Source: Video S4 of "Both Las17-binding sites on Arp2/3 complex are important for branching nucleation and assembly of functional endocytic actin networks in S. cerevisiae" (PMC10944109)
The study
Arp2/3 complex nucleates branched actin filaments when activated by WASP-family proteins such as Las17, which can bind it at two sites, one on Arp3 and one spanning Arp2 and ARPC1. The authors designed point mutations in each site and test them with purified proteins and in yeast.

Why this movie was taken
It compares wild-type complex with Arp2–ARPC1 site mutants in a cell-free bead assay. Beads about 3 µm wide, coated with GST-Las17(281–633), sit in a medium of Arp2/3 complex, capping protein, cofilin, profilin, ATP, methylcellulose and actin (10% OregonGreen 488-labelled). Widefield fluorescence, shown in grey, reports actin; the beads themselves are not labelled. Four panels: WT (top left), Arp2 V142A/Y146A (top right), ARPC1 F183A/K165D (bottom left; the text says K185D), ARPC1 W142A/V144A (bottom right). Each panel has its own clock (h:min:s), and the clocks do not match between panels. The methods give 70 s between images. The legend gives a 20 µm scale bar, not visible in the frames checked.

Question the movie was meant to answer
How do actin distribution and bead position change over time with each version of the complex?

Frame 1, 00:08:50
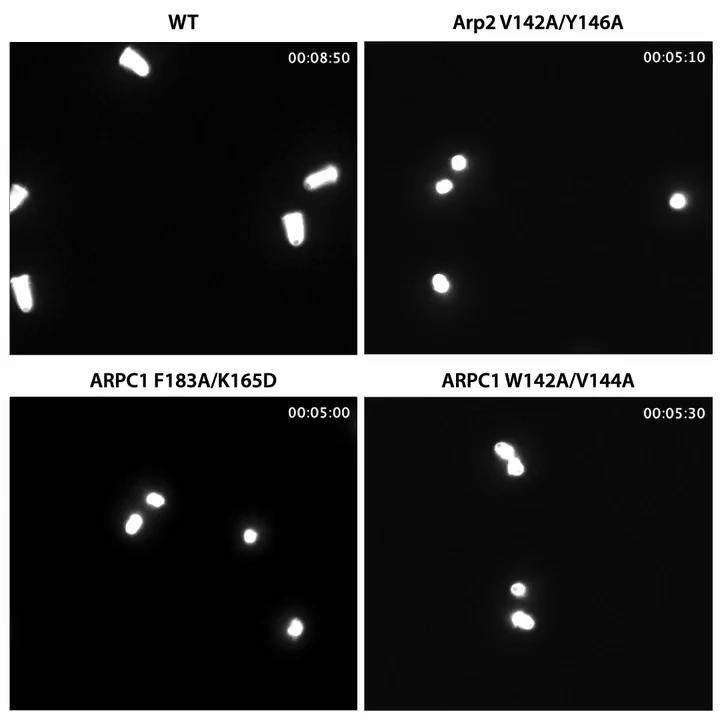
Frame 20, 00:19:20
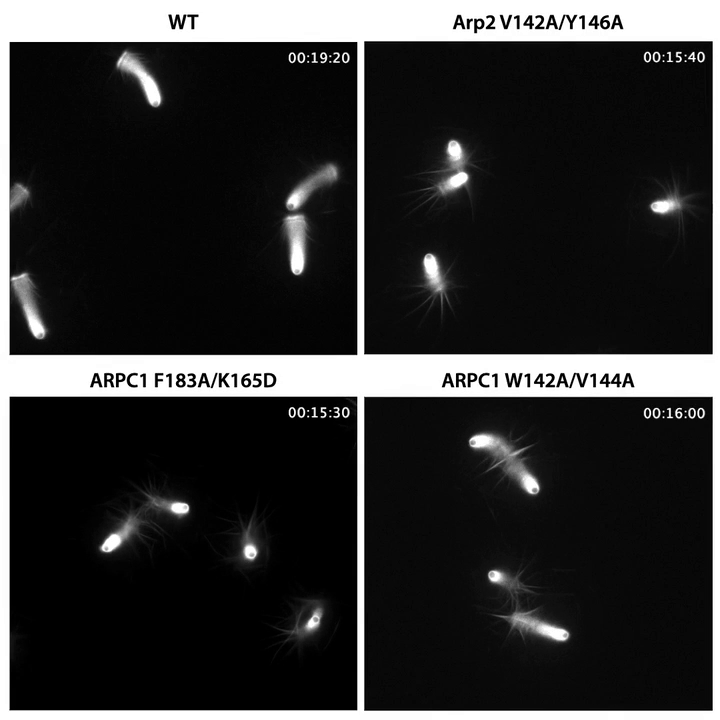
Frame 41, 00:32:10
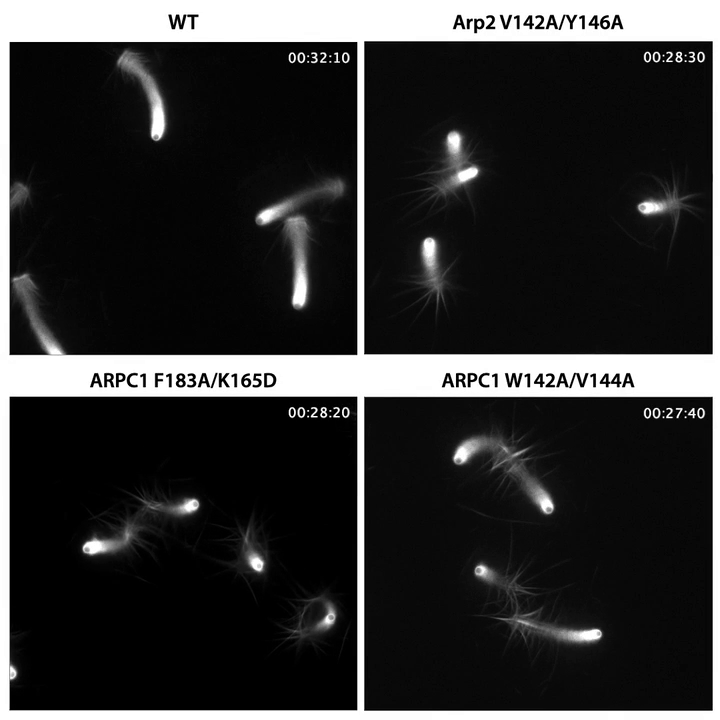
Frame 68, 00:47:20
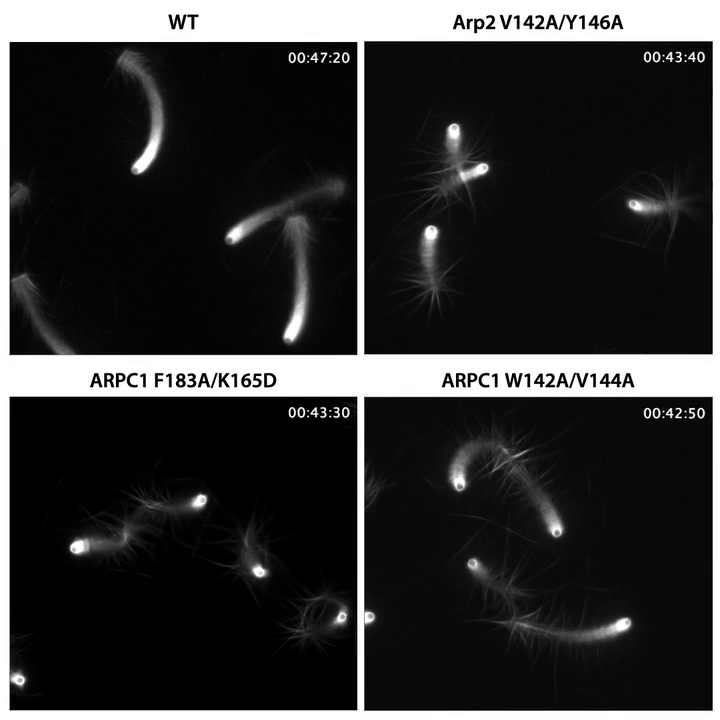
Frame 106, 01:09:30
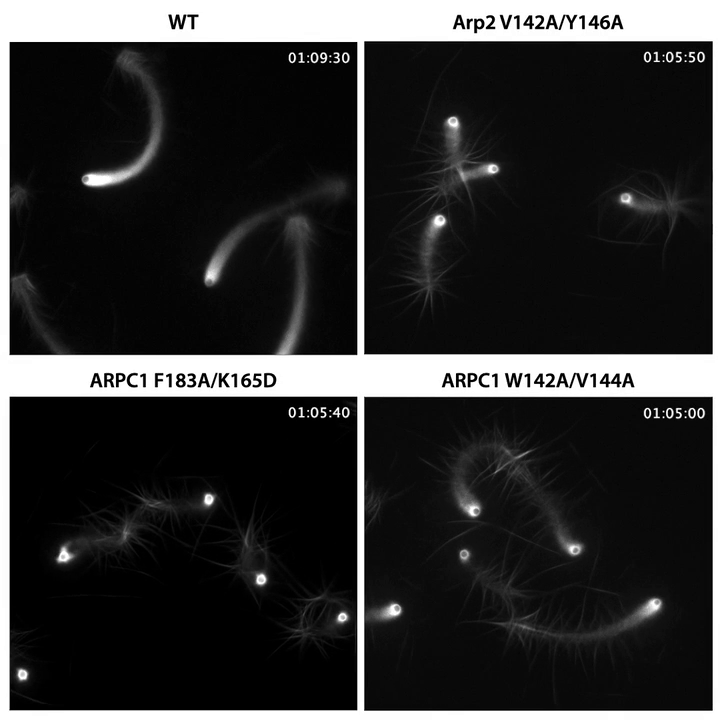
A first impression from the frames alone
A blocked wild-type bead keeps building actin and pushes its own whole tail backward. Seen: on reaching the neighbour's rear rim (about 21:40), the bead's own old end slides back by roughly 8 µm by about 29 min, while the neighbour's rim yields only 1-2 µm. Before and afterwards old ends stay almost still. Inference: assembly continues under load and thrust passes through a cohesive tail that slips through methylcellulose. The tail is a loosely held strut rather than a fixed rail, and an anchored rim resists more than a tail pushed along its axis. This accidental collision works as a built-in load test that the background does not mention.

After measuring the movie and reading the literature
One colliding bead's actin tail swings sideways
In one collision, an actin-propelled bead that ran into its neighbour's tail was not stopped but glanced off at its usual speed, while its own tail swung sideways by about 20 degrees with almost no push straight backward.

In the wild-type panel, one bead runs into the old rear rim of the tail beside it. The first reader saw the colliding bead's own old tail end move about 8 µm and read this as a blocked bead pushing its whole tail backward. This is one event, with no force measurement and no staged barrier, so its cause is untested.

The movement is real. The tail near its old end holds still within 2 px for nearly 12 minutes, starts to move at 21:40 as the bead meets the rim, travels about 17-18 px by 29:50, then stays put for over half an hour. That is 7-8 µm on a scale borrowed from Video S3. Four of four usable uncollided wild-type tails, two here and two in S3, do not do this, so drift is excluded.

The description needs correcting. The motion is a sideways swing of about 20°, largest near the old end and small near the bead. None of five tracked patches moved away from the contact point. Nor is the bead blocked: it glides along the rim at 3.3-3.8 px per image against 2.9 before, and leaves on a new heading. Because it slipped aside, this is no test of assembly under a strong load.

The best reading, at about 65%, is mechanical: a glancing contact turns the bead and its cohesive tail together. What survives of the first interpretation is that the tail holds together and is not fixed in place. Straight backward thrust, and the idea that a rim resists more than an axially pushed tail, are not supported.

Several measurements count against a clean rigid lever. Fitted pivots scatter, the middle and front patches end 6-8 px closer to the contact, and a free rod should pivot farther along its length. Sticking of the two tails by crowding could explain this and cannot be tested here.

Video S3 has one comparable event, two K363D beads meeting head-on. Both tails turn from contact, but the upper one turns around its nearly still old end and the lower one keeps drifting afterwards. Turning at contact is therefore 3 of 3 tails in two collisions; swinging about the contact point is 1 of 3. Other S3 and S4 panels show no clear further collision by eye.

The paper does not discuss collisions and excludes crossing tracks. The nearest opened paper, PMC3281059, already describes tails pushed slowly rearward in similar medium; PMC3486854 fixes the distant tail by assumption. Only the collision geometry is left as new: a neat, uncontrolled example of known tail mechanics.

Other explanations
1. Straight backward thrust through a strut with a blocked bead (first reader). For: old end moves 7-8 µm; about 4 px of the shift lies backward along the local rear axis; tail growth continues. Against: 0 of 5 patches recede from the contact, and the bead never slows below its earlier speed during contact. About 7%.

2. Attraction or zippering of the two tails by methylcellulose crowding or bundles. For: tails end close together, pivot at the contact, middle and front patches draw nearer to the contact, and a loose bundle between the tails also moves 3-7 px (poor fit). Against: motion starts on arrival and stops once the bead passes. Not testable here. About 22%.

3. Drift, flow or stage shift. Against: 4 of 4 uncollided rears lack the motion. Under 3%.

4. Fading misread as motion. Against: half-maximum centreline and registration agree, and position holds for 35 min of further fading. Under 3% in S4; it did mislead the S3 registration.

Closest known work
Nearest, opened: PMC3281059. N-WASP WCA nanofibers and beads in 0.25% methylcellulose: the tail network 'either remained stationary or was pushed rearward at a slow rate', and rare two-tailed fibers stayed while tails were pushed away. Same: a cohesive tail can move through such a medium. Differs: no collision or sideways swing in the passages read. What is left as new is only the collision geometry.

PMC3486854 (opened): propulsion model that makes nodes more than a few microns from the bead immobile, 'representing the adhesion of the actin tail to the substrate', and covers turning and load response. Differs: distant tail fixed by assumption; no collision in the passages read.

PMC2738636: abstract only; simulation of bead motility.

Marcy 2004 (micromanipulated actin comets, PMC395911): cited in PMC3486854; could not be opened, so it may hold closer results.

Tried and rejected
Ridge tracing jumped to the neighbour's tail. A wide bead search slipped into the gap between tails and was replaced by a narrow dark-spot search. Template tracking of the neighbour's rim drifted. S3 rear registration was misled by fading: it gave 18° and about 12 px even for an uncollided K363D bead, so it does not count for or against; S3 statements rest on centrelines, which also use fading tails. Bead-end brightness read 255 throughout, through saturation or inclusion of border or label. Nine searches found no collision report; they cover open titles and abstracts only.

